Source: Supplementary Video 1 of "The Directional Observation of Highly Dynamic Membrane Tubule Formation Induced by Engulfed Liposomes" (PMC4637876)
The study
The authors give NIH3T3 mouse fibroblasts liposomes made of a lysine-based, amino-rich cationic lipid (OO4) and the helper lipid DOPE (1:3), labelled with Cy5-oligonucleotide, and follow the liposomes by live fluorescence microscopy after uptake.

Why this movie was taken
The text cites it with Fig. 3a, the early stage of a series at increasing times after uptake (legend: incubation within 3 h; the exact time for this movie is not stated). Green is tubulin-GFP, marking microtubules; yellow is Cy5-labelled internalized liposomes, which range from orange-red to yellow in these frames. Single-panel, two-colour wide-field view, live in HBSS at room temperature. 57 frames, 512 x 512 pixels; no clock or scale bar is printed. The methods give 106 nm per pixel (field about 54 µm, if not resized) and 10 Hz recording unless stated otherwise; this file's frame interval is not confirmed.

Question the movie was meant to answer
How are the internalized liposomes arranged at this stage, and do they move, and how, relative to the microtubules?

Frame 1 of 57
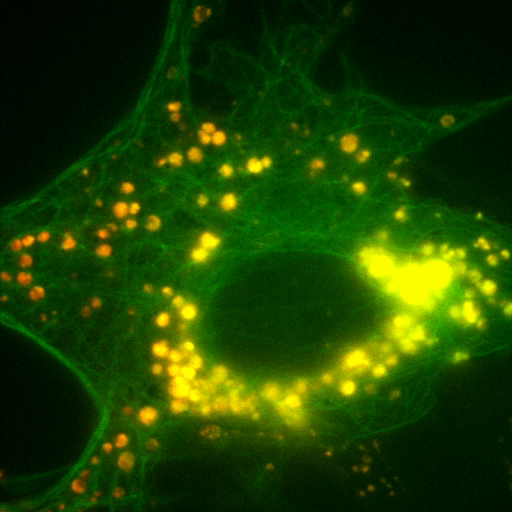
This fibroblast has taken up cationic liposomes and holds them as cargo within its microtubule network. In fibroblasts generally, amino-rich lipid particles bind the negatively charged cell surface and are endocytosed; dynein then hauls the endosomes toward microtubule minus ends near the nucleus, while kinesins pull outward. DOPE is included because it can destabilise endosomal membranes and help release the oligonucleotide. The movie asks whether the cargo is arranged and moved along these tracks.

At this early stage the cargo is already unevenly distributed. Tubulin-GFP shows a dense mesh around the dark, tubulin-free nucleus and bundles along the cell's concave edges and into its extensions. Cy5 carriers crowd one side of the nucleus and merge into a saturated mass at one end, where individual carriers cannot be counted. Elsewhere they remain separate, singly or in small groups, out to the periphery. Many are round and about 1–2 µm across by the stated pixel size, and several look mottled, so each is probably a compartment or cluster holding several liposomes.

The perinuclear crowding fits inward transport, but thicker cytoplasm there could contribute. Cy5 marks the oligonucleotide, not the endosomal membrane, and one frame cannot show which carriers are moving or attached to microtubules.

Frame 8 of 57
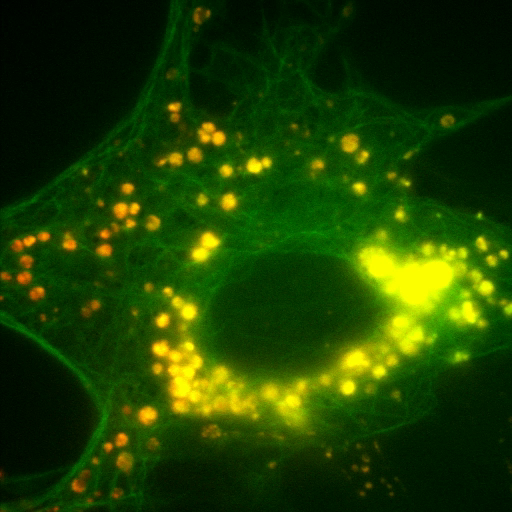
Most of the cargo is being held in place, but the cell has begun hauling one small carrier inward. In the outer cytoplasm, on the side of the nucleus away from the saturated mass, this carrier sits almost still for the first few frames, then runs about 2.5 µm toward the nucleus, stretched along its path. A long, directed run toward the cell centre is best explained by motor transport on a microtubule, probably by dynein, although no single filament can be resolved beneath it. The large carriers keep their neighbours and positions, probably confined by the dense mesh and crowded cytoplasm or held by opposing motors.

A small carrier near the concave edge beside the pointed extension shifts roughly 1.2 µm outward along that edge. This would fit kinesin-driven movement, but the edge microtubule ahead of it straightens from a kinked shape over the same frames, so filament or edge movement may carry it.

Filaments arching over the upper nuclear margin also change curvature, probably by bending or sliding. The tracks are therefore not rigid, and some small carrier shifts could come from moving microtubules rather than motor stepping.

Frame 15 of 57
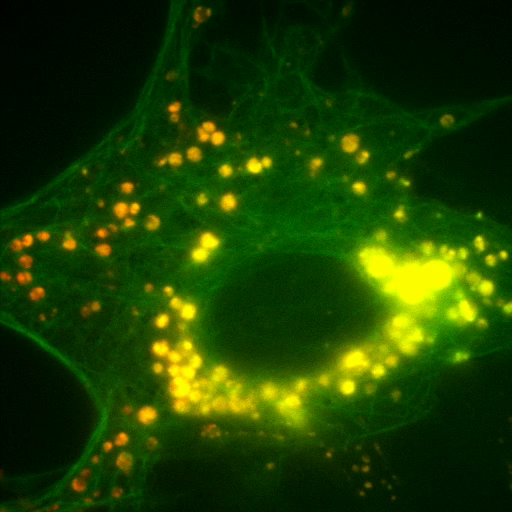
The inward-moving carrier completes its run and then reverses, which is how a motor-driven cargo on a microtubule behaves rather than one being passively jostled. It travels another 2.5 µm or so toward the nucleus, making about 5 µm in all, then slips back roughly 1.2 µm and starts forward again. Such reversals fit opposing dynein and kinesin on the same carrier or a switch of track, but the motors are not visible. Its fastest steps exceed 1 µm between frames. Dynein in HeLa cells averages about 1.2 µm/s [PMC13016606], so the frames are probably much farther apart than 0.1 s.

Nearly all other cargo stays in place. The small carrier on the concave edge beside the pointed extension remains within about 0.2 µm of where it was, still elongated, so its earlier shift looks like a short run followed by a pause. A few other small carriers shift by about 0.3 µm, which fits confined jiggling or drifting filaments. The saturated perinuclear mass keeps its outline.

The wavy filament arching over the nucleus is now less distinct and flatter, probably through bending, sliding or a shift in focus.

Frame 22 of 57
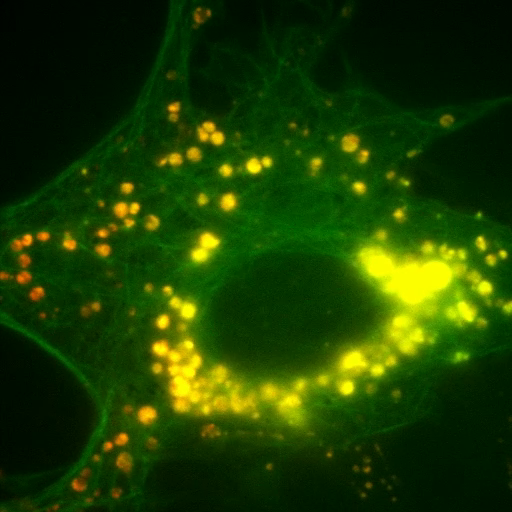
The cell has delivered its one long-distance traveller to a new site and parked it. The carrier that ran inward and reversed makes a last advance of about 0.8 µm right after frame 15, then stays within about 0.2 µm of its new position, in the cytoplasm between the cell edge and the nucleus. Transport therefore comes in brief bursts between long holds, and this cargo stops well short of the perinuclear crowd. Nearly everything else remains a parked store: large carriers keep their neighbours and mostly move by no more than about 0.2 µm, and the saturated mass shows no resolvable arrivals or departures.

The elongated carrier on the concave edge beside the pointed extension has crept roughly 0.3 µm farther outward, still aligned with that edge. Its stall was therefore probably a pause, although movement of the microtubule or cell edge could also carry it. A few other small carriers shift by about 0.3 µm in differing directions, which fits local jiggling better than coordinated transport. Microtubules over the nucleus change subtly, while the broader network holds its layout.

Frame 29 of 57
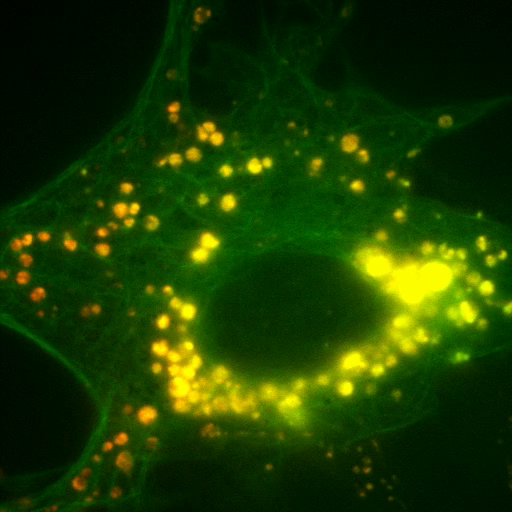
The cell remains in the same holding state, with its cargo jostling locally rather than being carried across the cytoplasm. The carrier that ran inward stays parked, most large carriers keep their positions to within about 0.2 µm, and the perinuclear mass shows no resolvable arrival or departure. The elongated carrier on the concave edge beside the pointed extension has paused again, so its outward progress is intermittent. This fits short motor-driven runs broken by pauses, but its halt gives no further evidence for which motor or track is involved.

In the outer cytoplasm away from the saturated mass, one carrier of a touching pair keeps swinging around its dimmer partner, about 0.3 µm in this interval and 0.6 µm since the start, without leaving it. The two are probably tethered or held in one compartment while a filament or motor pulls on one side. A mid-sized carrier between the nucleus and the concave edge also shifts about 0.3 µm.

Curved microtubules among the carriers on that side become easier to trace, probably because they bend or move into focus, while carriers beside them stay nearly still; those carriers may be unattached or held by other structures.

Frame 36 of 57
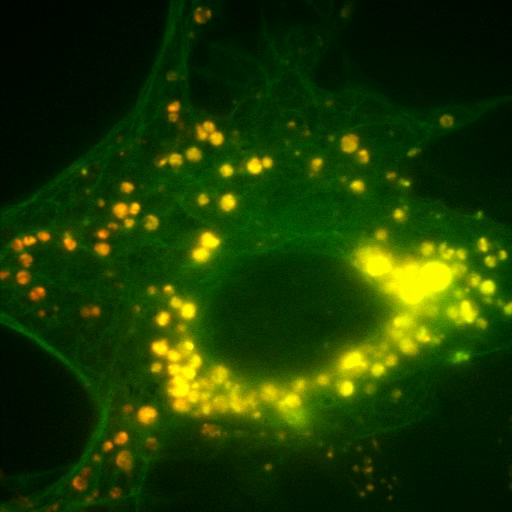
The cell continues to park most of its cargo, while a few small carriers stay mobile. Large carriers generally shift by no more than about 0.2 µm, and the saturated perinuclear mass shows no resolvable gain or loss. The elongated carrier on the concave edge beside the pointed extension remains paused, so its earlier outward creep has not become sustained transport.

A faint small carrier in the outer cytoplasm, on the side of the nucleus away from that mass, shifts about 0.6–0.7 µm. In the upper extension, a small carrier that had hovered beside a large mottled one jumps about 0.8 µm closer to the cell body within a couple of frames and stays there. This could be a short inward run, probably dynein-driven, or the release of a tether to the large carrier, which barely moves. A focus change is less likely, because the spot can be followed through the jump.

Small carriers probably meet less resistance from the microtubule mesh, so size may partly determine which cargo moves.

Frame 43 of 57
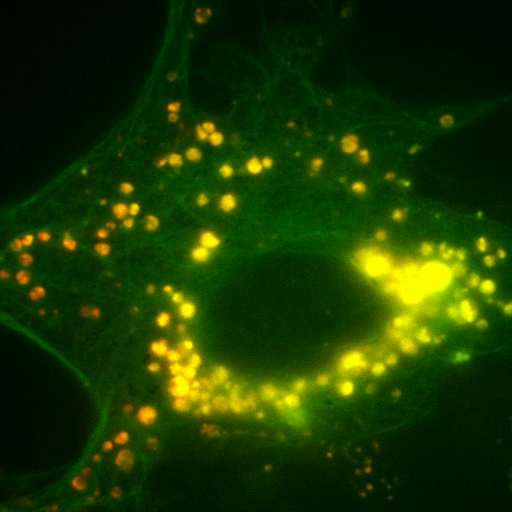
The cell still keeps its bulk cargo parked, but Cy5 cargo in the thin margin on the carrier-crowded side of the nucleus now takes a different form. Near frame 41 a faint tubule about 2 µm long appears among the scattered small carriers there and is still extended at frame 43. It carries Cy5, so it is probably a liposome-bearing membrane drawn out by a motor pulling along a microtubule, although a preformed tubule moving into focus is possible.

The elongated carrier on the concave edge beside the pointed extension has left its pause and crept about 0.3 µm farther outward. Biased movement along an edge microtubule still fits, but the microtubule or cell edge could be shifting.

Beside the nucleus, on the flank away from the saturated mass, a small carrier moves about 0.4 µm toward its smaller neighbour while the larger carrier next to it barely shifts. This is local rearrangement more than inward delivery. The faint spot in the upper extension stays put, so any inward run there has not continued.

Microtubules in the thin upper region now form more visible loops, probably through bending or sliding. The perinuclear mass shows no resolvable gain or loss.

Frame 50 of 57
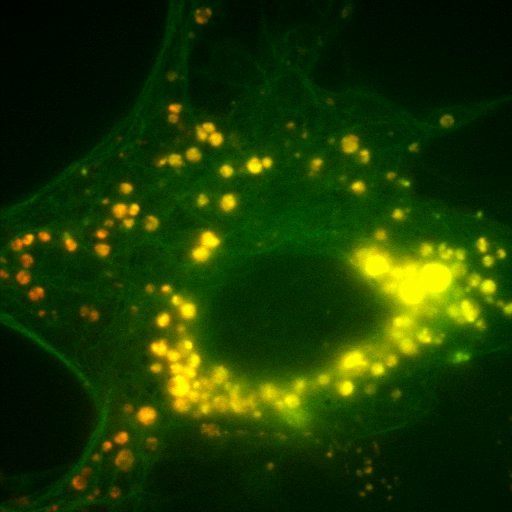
The cell still holds its bulk cargo, while the faint Cy5 tubule in the thin margin proves mobile. It swings and shifts about 1 µm toward the cell body, staying elongated among small carriers that hardly move. Movement of a drawn-out membrane without its neighbours fits motor pulling along a microtubule better than general flow or cell-edge movement, though no filament is resolved beneath it.

The elongated carrier on the concave edge beside the pointed extension edges at most a few tenths of a micrometre farther along, then settles, and it changes from elongated to compact. Its rounding may mean that the force stretching it along the edge has been released, as when a motor detaches, but rotation of an elongated body would look similar.

Beside the nucleus, the small carrier and the smaller neighbour it had approached separate again by about 0.2 µm. That back-and-forth fits confined motion better than delivery along a track. Large carriers and the saturated mass keep their places.

Microtubules in the thin upper region remain looped as their tubulin-GFP fades, so the flexible scaffold has kept its bent form around largely stationary cargo.

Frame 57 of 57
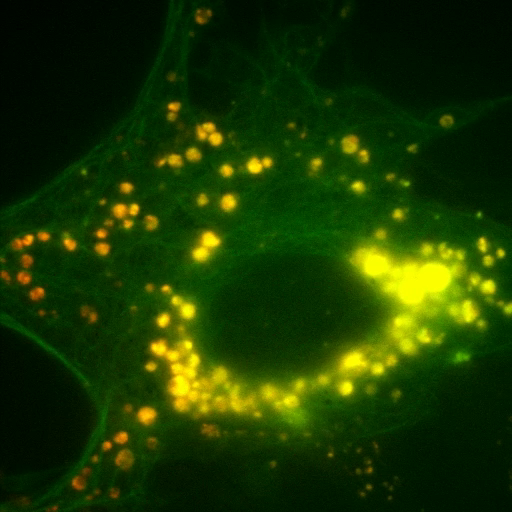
The cell ends the movie with its cargo still largely parked, though one carrier makes an isolated jump. On the nuclear flank away from the saturated mass, a mid-sized carrier at the outer side of the crowd holds still, then shifts about 0.5 µm away from the nucleus in the last few frames, while adjoining carriers barely move. A brief kinesin-driven step or the release of a tether would both fit; no microtubule can be resolved beneath it.

In the thin margin, the faint tubule shortens into a blob that lies nearer the cell body, probably the same membrane drawn inward as it recoils. The carrier by the pointed extension stays compact and slips back only about 0.15 µm, so it offers no further evidence of outward transport. Lobes of the perinuclear mass become easier to separate as Cy5 fades, without a resolvable arrival or departure.

Overall, carriers are dispersed through the microtubule network and crowded near the nucleus, mostly confined, with rare excursions that include one inward run of about 5 µm. If recording was at 10 Hz, this spans only about 6 s, but that run's speed suggests a longer interval; either way, infrequent inward runs could have built the crowding.

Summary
This fibroblast stores internalized liposomes in rounded carriers, probably endosomal compartments or liposome clusters, within its microtubule network. In other cells, dynein draws such cargo toward the nucleus and kinesin outward, while mesh and tethers confine it. In frame 1 the carriers are already crowded around the nucleus and scattered through the outer cytoplasm, and this layout persists to frame 57.

Rare movements interrupt the holding state. Between frames 3 and 11 a small carrier in the outer cytoplasm runs about 5 µm toward the nucleus, backs up about 1.2 µm, advances again by frame 16 and parks. A small carrier beside the pointed extension moves about 2 µm along the cell edge in bouts (frames 4–9, 18–23, 38–47), then becomes compact and stops. A Cy5-bearing tubule about 2 µm long appears in the thin margin near frame 41, moves toward the cell body and shortens. On the nuclear flank, a mid-sized carrier shifts about 0.5 µm outward between frames 53 and 57, after stretching that way near frame 43. Microtubules flex around mostly stationary cargo; tubulin-GFP and Cy5 each fade by roughly a quarter to a third, probably through bleaching.

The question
The movie answers this partly. The arrangement is clear in frames 1–57: carriers lie singly and in small groups across the microtubule-filled cytoplasm, with dense crowding beside the nucleus, and most are not visibly lined up along single filaments. Most move by only a few tenths of a micrometre, without coordinated flow. The run in frames 3–16 is the best evidence for microtubule transport: it is long, directed inward and bidirectional. The edge carrier is a weaker case, because the microtubule ahead of it straightens as it moves. Wide-field overlap cannot prove attachment, and neither motors nor filament polarity is visible. Timing is uncertain: at 10 Hz the movie lasts about 6 s and the runner's fastest steps would be about 13 µm/s, some ten times the mean dynein speed in HeLa cells [PMC13016606], so the interval is probably closer to a second.

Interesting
First, a carrier in the outer cytoplasm, on the side away from the saturated mass, swings roughly 90° around its neighbour between frames 1 and 57. The two may be tethered or pulled by different filaments. I am confident of the motion, not the cause. Faster 3D tracking with nocodazole or dynein inhibition would test it.

Second, the mobile tubule of frames 41–57 suggests that some liposome membrane can be pulled out of rounded carriers. Another movie of this series shows many elongated, tube-like carriers, so this may be an early, rare example. Confidence is moderate, because it is faint and could have moved into focus. A lipid label and an endosomal membrane marker, with motor inhibition, would test it.

Third, the nucleus gains no Cy5; its dim signal falls slightly, as expected from bleaching. Released oligonucleotides often enter nuclei in other cells, so most cargo may still be enclosed. Confidence is low to moderate, because dim signal could be hidden. Longer imaging with a galectin reporter of endosomal damage would test this.

